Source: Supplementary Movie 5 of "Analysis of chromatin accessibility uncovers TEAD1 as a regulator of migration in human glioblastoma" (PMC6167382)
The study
The authors compare open chromatin in stem-like cells sorted from human glioblastoma and from fetal germinal matrix, then use CRISPR-Cas9 to knock out the transcription factors TEAD1 or TEAD4 in patient-derived glioblastoma lines and test how the cells behave.

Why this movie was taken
It belongs to a set of spheroid assays comparing control (sham CRISPR), TEAD1-knockout, and TEAD1-knockout cells given an added gene. Here TEAD1-knockout cells (line G-13063 according to the matching figure) were infected with lentivirus to overexpress CDH11 (cadherin-11). Spheres grown for about a week in low-adherence conditions were placed on a poly-D-lysine plus laminin substrate in serum-free medium without EGF or bFGF. Single panel, live grey-scale images that look like transmitted light; no fluorescent marker is described. Taken on an In Cell Analyzer 2200, one image per hour, 30 images, described as 0 to 30 h for the companion movie with similar parameters here. No clock or scale bar is visible in the frames supplied.

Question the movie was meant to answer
How do the spheroids and their cells behave over time on the substrate when CDH11 is overexpressed in TEAD1-knockout cells?

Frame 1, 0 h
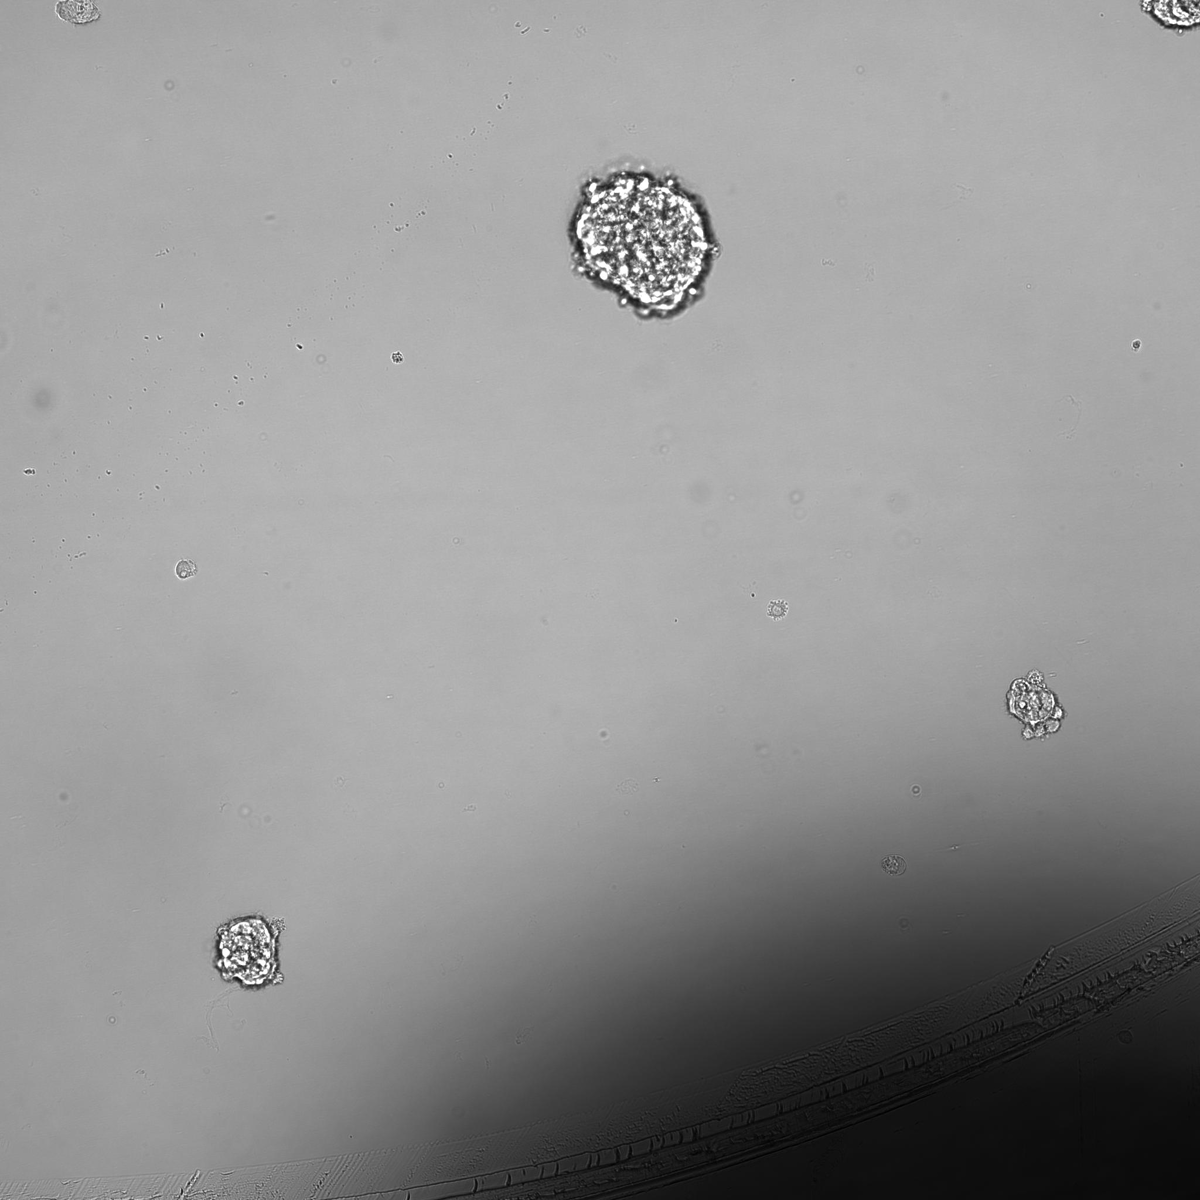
These are patient-derived glioblastoma cells growing as spheroids, in which cell–cell adhesion holds the mass together until a permissive substrate offers competing grip. Laminin, a matrix protein around brain vessels that glioma cells can follow, binds integrins, while poly-D-lysine adds charge-based attachment. To leave, a cell must build adhesions, extend a protrusion, pull with actomyosin and loosen its contacts with neighbours. TEAD1, a DNA-binding partner of YAP/TAZ, drives many adhesion, cytoskeletal and matrix genes in other cells. Here it is knocked out and CDH11, a mesenchymal cadherin, is added back. CDH11 could tighten the sphere by homophilic binding or support protrusion and movement: migrating neural crest cells depleted of it fail to form protrusions [PMC3877381], and its knockdown lowers TGFβ-stimulated motility of glioblastoma cells [PMC3737231]. The experiment asks which dominates. Without EGF or bFGF, outgrowth would owe less to added mitogens.

At this moment the cells are still organised by each other rather than by the laminin. The large spheroid and the smaller one near the well edge are compact, with rounded cells studding their rims, and the smallest cluster, with single cells bulging from its edge, looks like a loose rosette. No clear skirt of flattened cells surrounds any of them, so spreading has barely begun, if at all. The few isolated rounded cells or fragments were probably shed during plating; their viability is uncertain.

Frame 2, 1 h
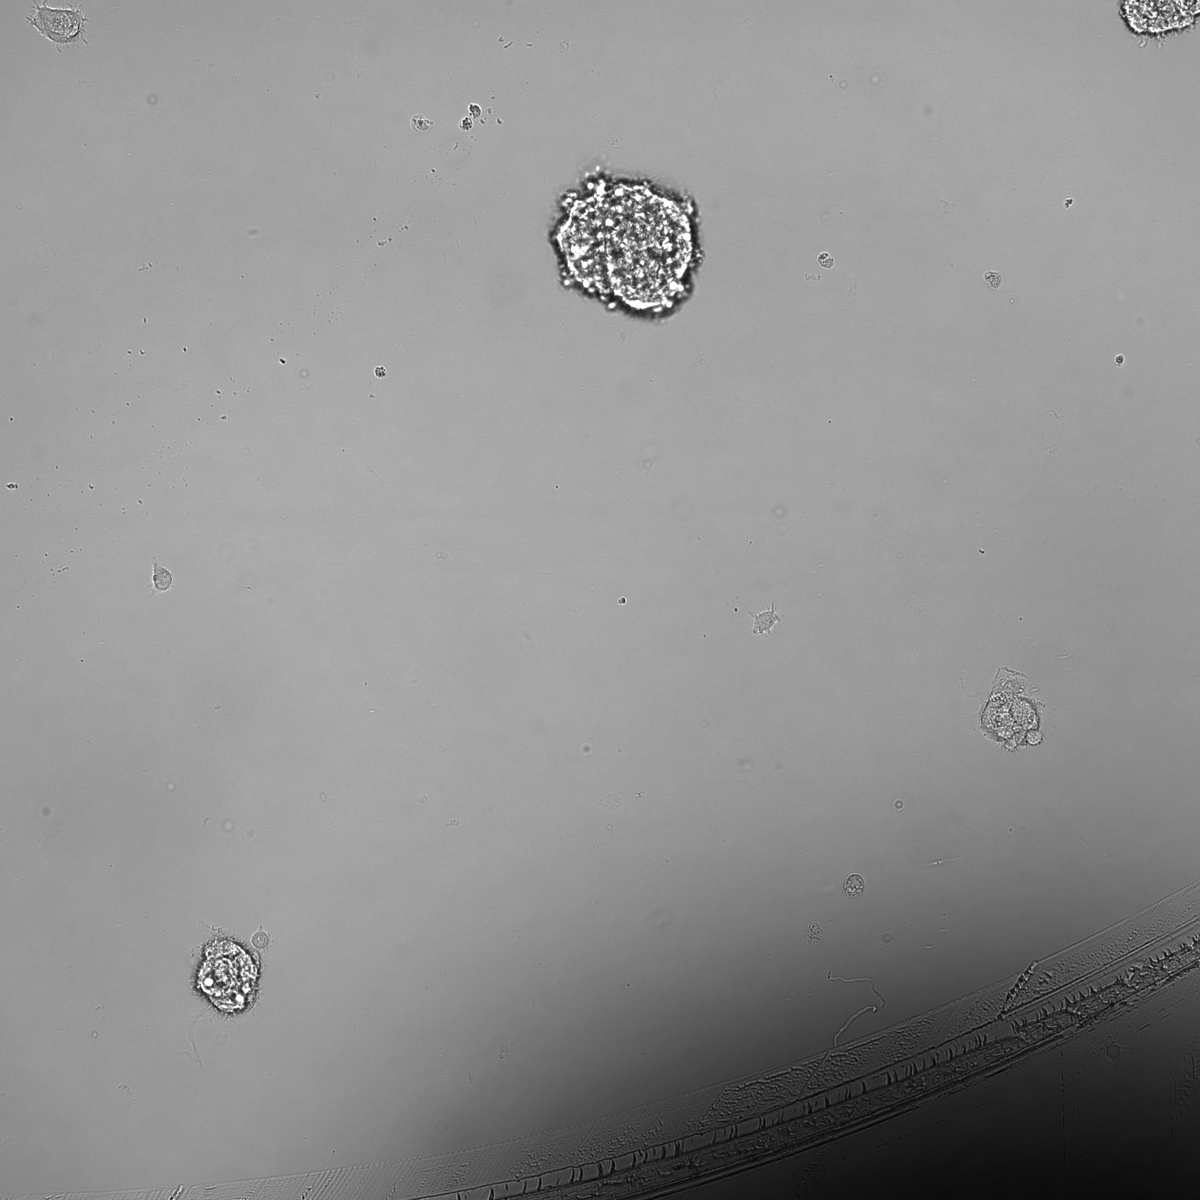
The cells touching the laminin have begun to convert simple contact into active adhesion, and those with the fewest neighbours do so fastest. The small rosette has flattened: most of its bulging peripheral cells have merged into a lower mass, and a thin, broad lamella now reaches out from one side with fine spikes around it. Such a sheet is probably driven by branched actin assembly and held by new integrin contacts. Two isolated cells have also responded, one with a single pointed process and one with longer spikes than before, so at least these are alive, which settles part of my earlier doubt about viability. A third is still round, and another small cell or fragment appears to have settled since.

The smaller spheroid and the one at the field edge show short, hair-like protrusions, but the large spheroid is still compact without a skirt. Probably only a small fraction of its cells reach the substrate yet, while cohesion holds the rest. Whether CDH11 contributes cannot be told from this movie alone.

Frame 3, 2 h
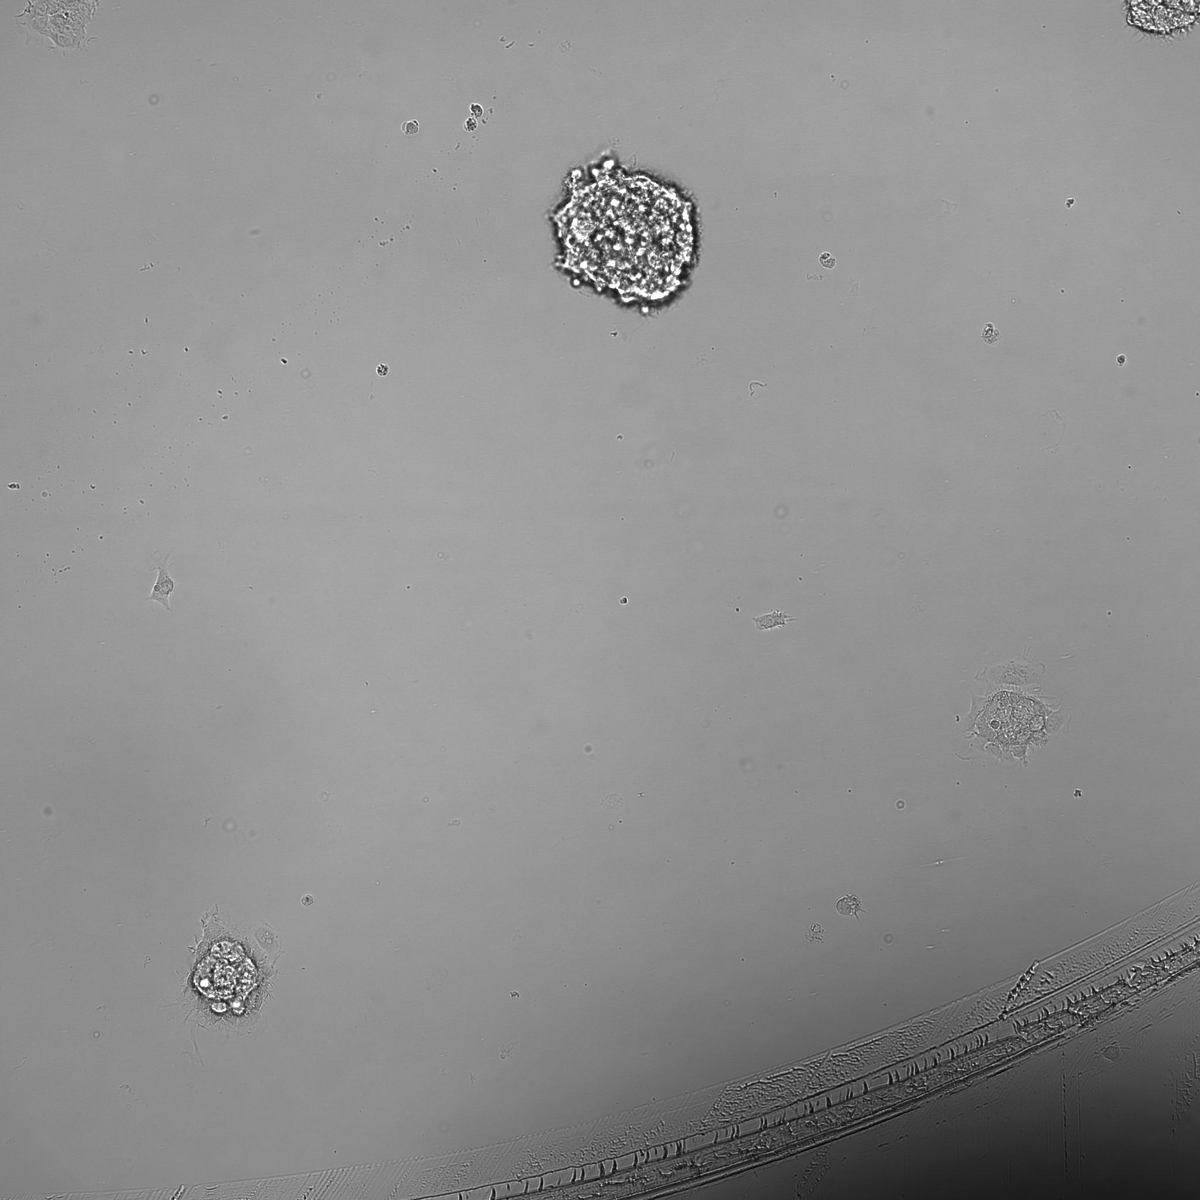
Adhesion to the laminin is now overtaking cohesion in the smaller groups, which are collapsing into low, spread islands. The rosette's core has flattened and lost its bulging outline, lamellae extend around most of its rim, and at the side where the first lamella formed a very thin cell or sheet now lies out ahead, joined to the core only by a faint zone. That cell has probably gained enough integrin grip to pull against its cadherin contacts, but it has not clearly detached.

The smaller spheroid has gained its first skirt, a thin, spiky lamella around a still-rounded core, and the round cell beside it has flattened. Isolated cells are spreading too: one has become spindle-shaped, another elongated, and a formerly round one has sprouted spikes.

The large spheroid remains compact, with only rounded cells bulging more at one edge. This size dependence fits a smaller share of its cells touching the substrate, though stronger cohesion is possible.

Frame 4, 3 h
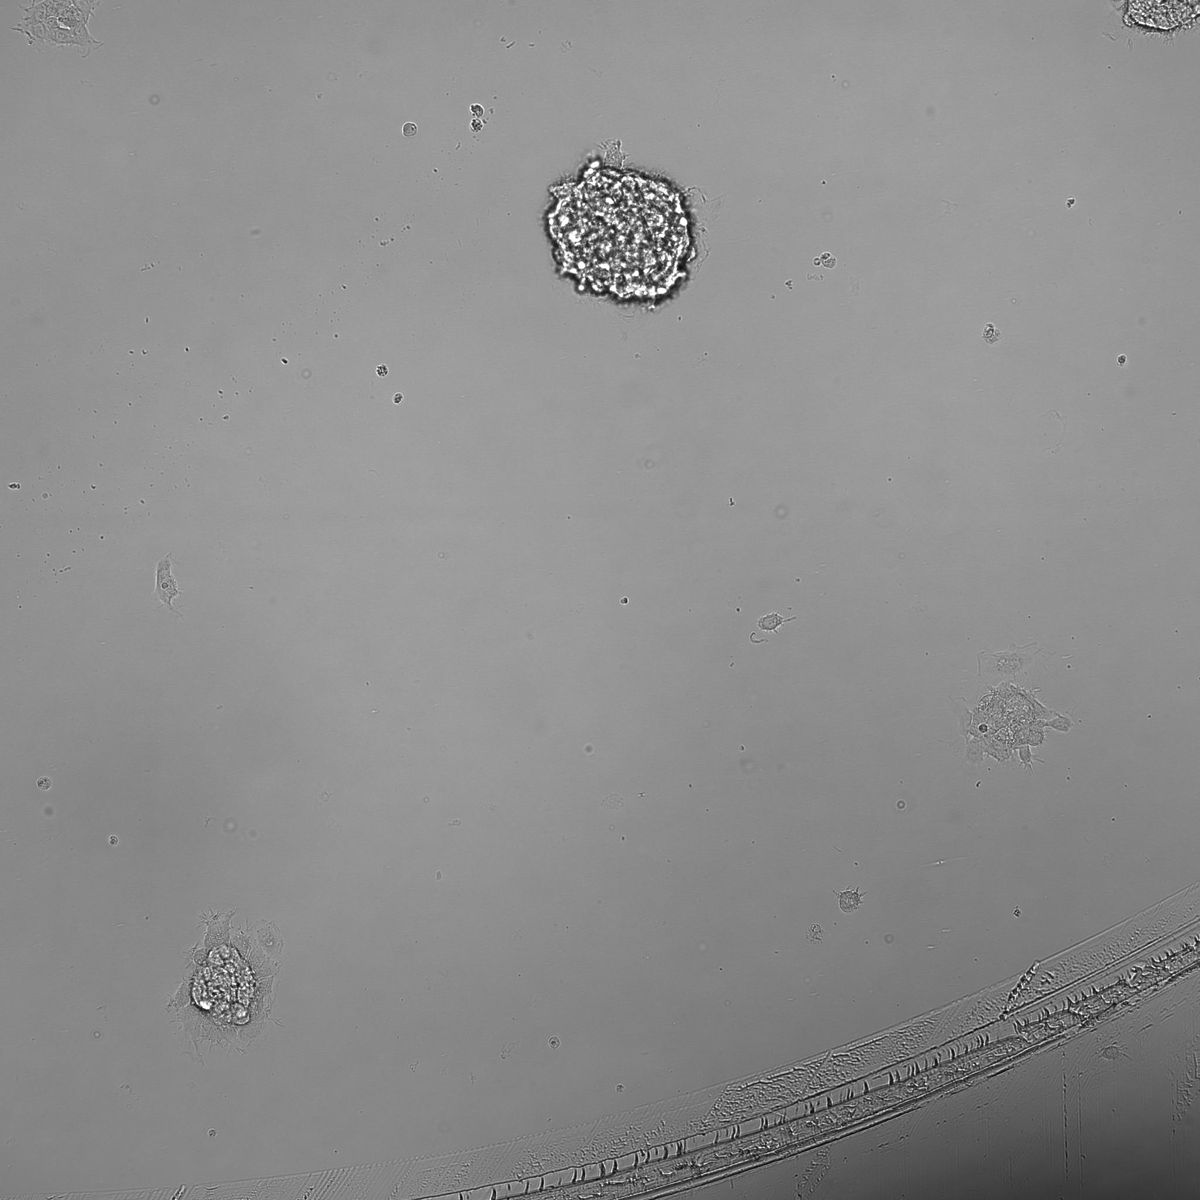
Cells in the small island are now starting to act as individuals, pulling outward while still held to their neighbours. The leading thin cell is separated from the rosette by what looks like bare substrate, so it has probably detached, although a very fine tether could be missed. The core's edge has become angular: single cells jut out as tapered, spike-tipped lobes where there was a smoother lamella. This suggests polarised protrusion and actomyosin traction working against remaining cadherin contacts.

The smaller spheroid's skirt has widened around most of its rim as its core lowers, with one broad protrusion reaching farther out. The large spheroid shows its first real engagement: a flattened, spiky cell at one pole and fine processes along one flank, which supports delayed contact rather than an inability to adhere. Spreading is reversible, since one isolated elongated cell has shortened to an oval with a single process. Without the controls alongside, none of this can be assigned to CDH11.

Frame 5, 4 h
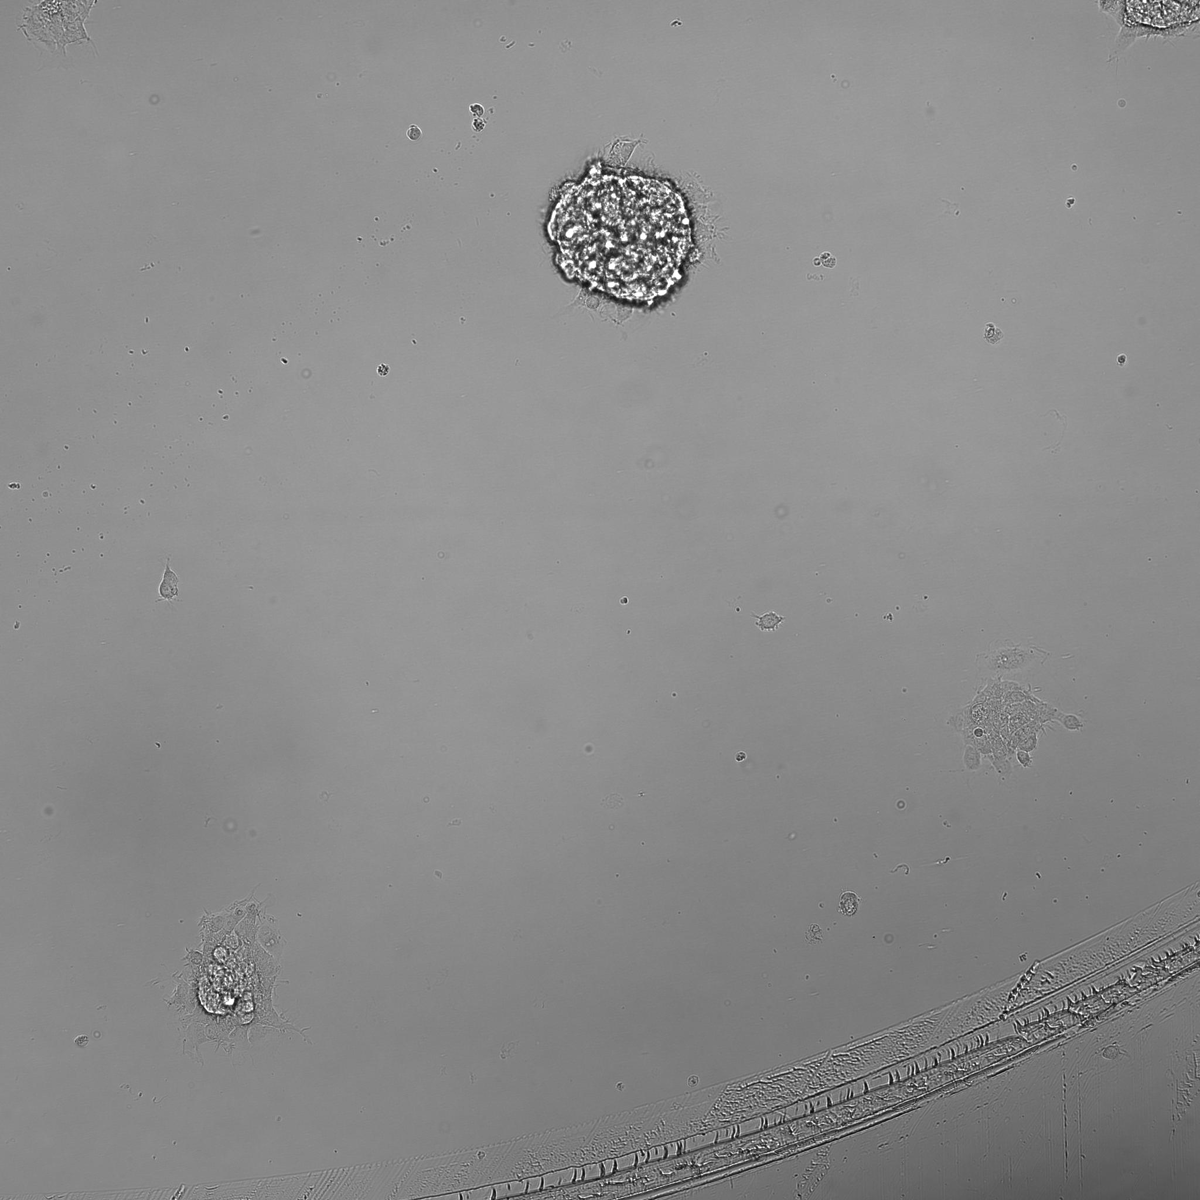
The smaller spheroid is now passing from a mass held by its neighbours to a sheet held by the laminin. Its raised core has shrunk, individual rounded cells stand out within it, and the skirt has broadened on the side of its long protrusion while a pointed process reaches out opposite. Cells are probably being drawn down into the sheet as basal cells spread and pull, with rearranging cadherin contacts letting them slide without scattering.

In the island, several edge cells have compact bodies displaced outward but still touching or tethered to the group, so traction has not yet overcome adhesion there. The leading cell remains separate but has narrowed without moving far, so detachment does not guarantee rapid migration.

The large spheroid is engaging more of its rim, with new lamellae at the opposite pole and a wider spiky fringe along one flank, though its core stays tall. Isolated cells have lost long processes or rounded up; perhaps their adhesions are immature, or neighbours help stabilise spreading.

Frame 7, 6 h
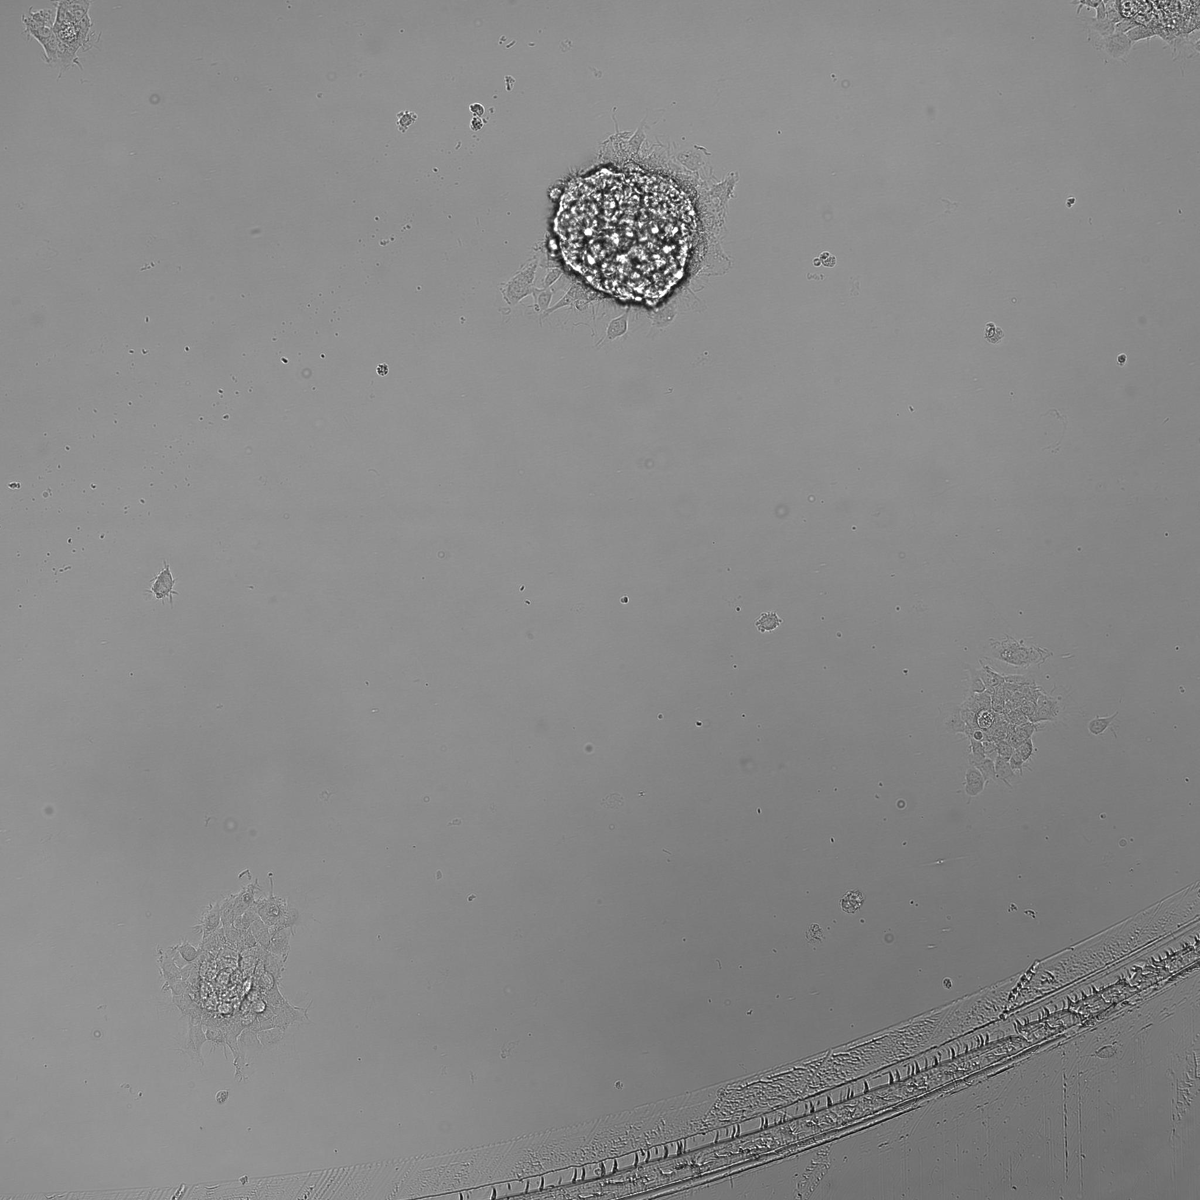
Cells of the large spheroid are now moving onto the laminin, so its delay looks more like limited early contact than an inability to adhere. Spiky lamellae, few at 5 h, have joined by 6 h into a broad skirt along one flank, and on the opposite side individual cell bodies have emerged, including a spindle-shaped one just beyond the rim. Another stretch still carries rounded cells, and the core stays tall, so adhesion is recruiting cells locally without yet dismantling the mass.

The smaller spheroid's core is flattening into its sheet, probably as cells rearrange contacts and move down. In the small island, one edge cell had stretched away by 5 h but was still tied to a neighbour by a fine strand; by 6 h the strand is gone and the cell lies farther out, with a process pointing away from the group. Traction has probably broken that last contact. Its neighbours remain packed, so cohesion is giving way cell by cell. The isolated cells are less committed: one that was tapered has shortened into a spiky oval, and another that had put out spikes stays rounded without them, so early grip on laminin is easily lost. CDH11's contribution remains unresolved.

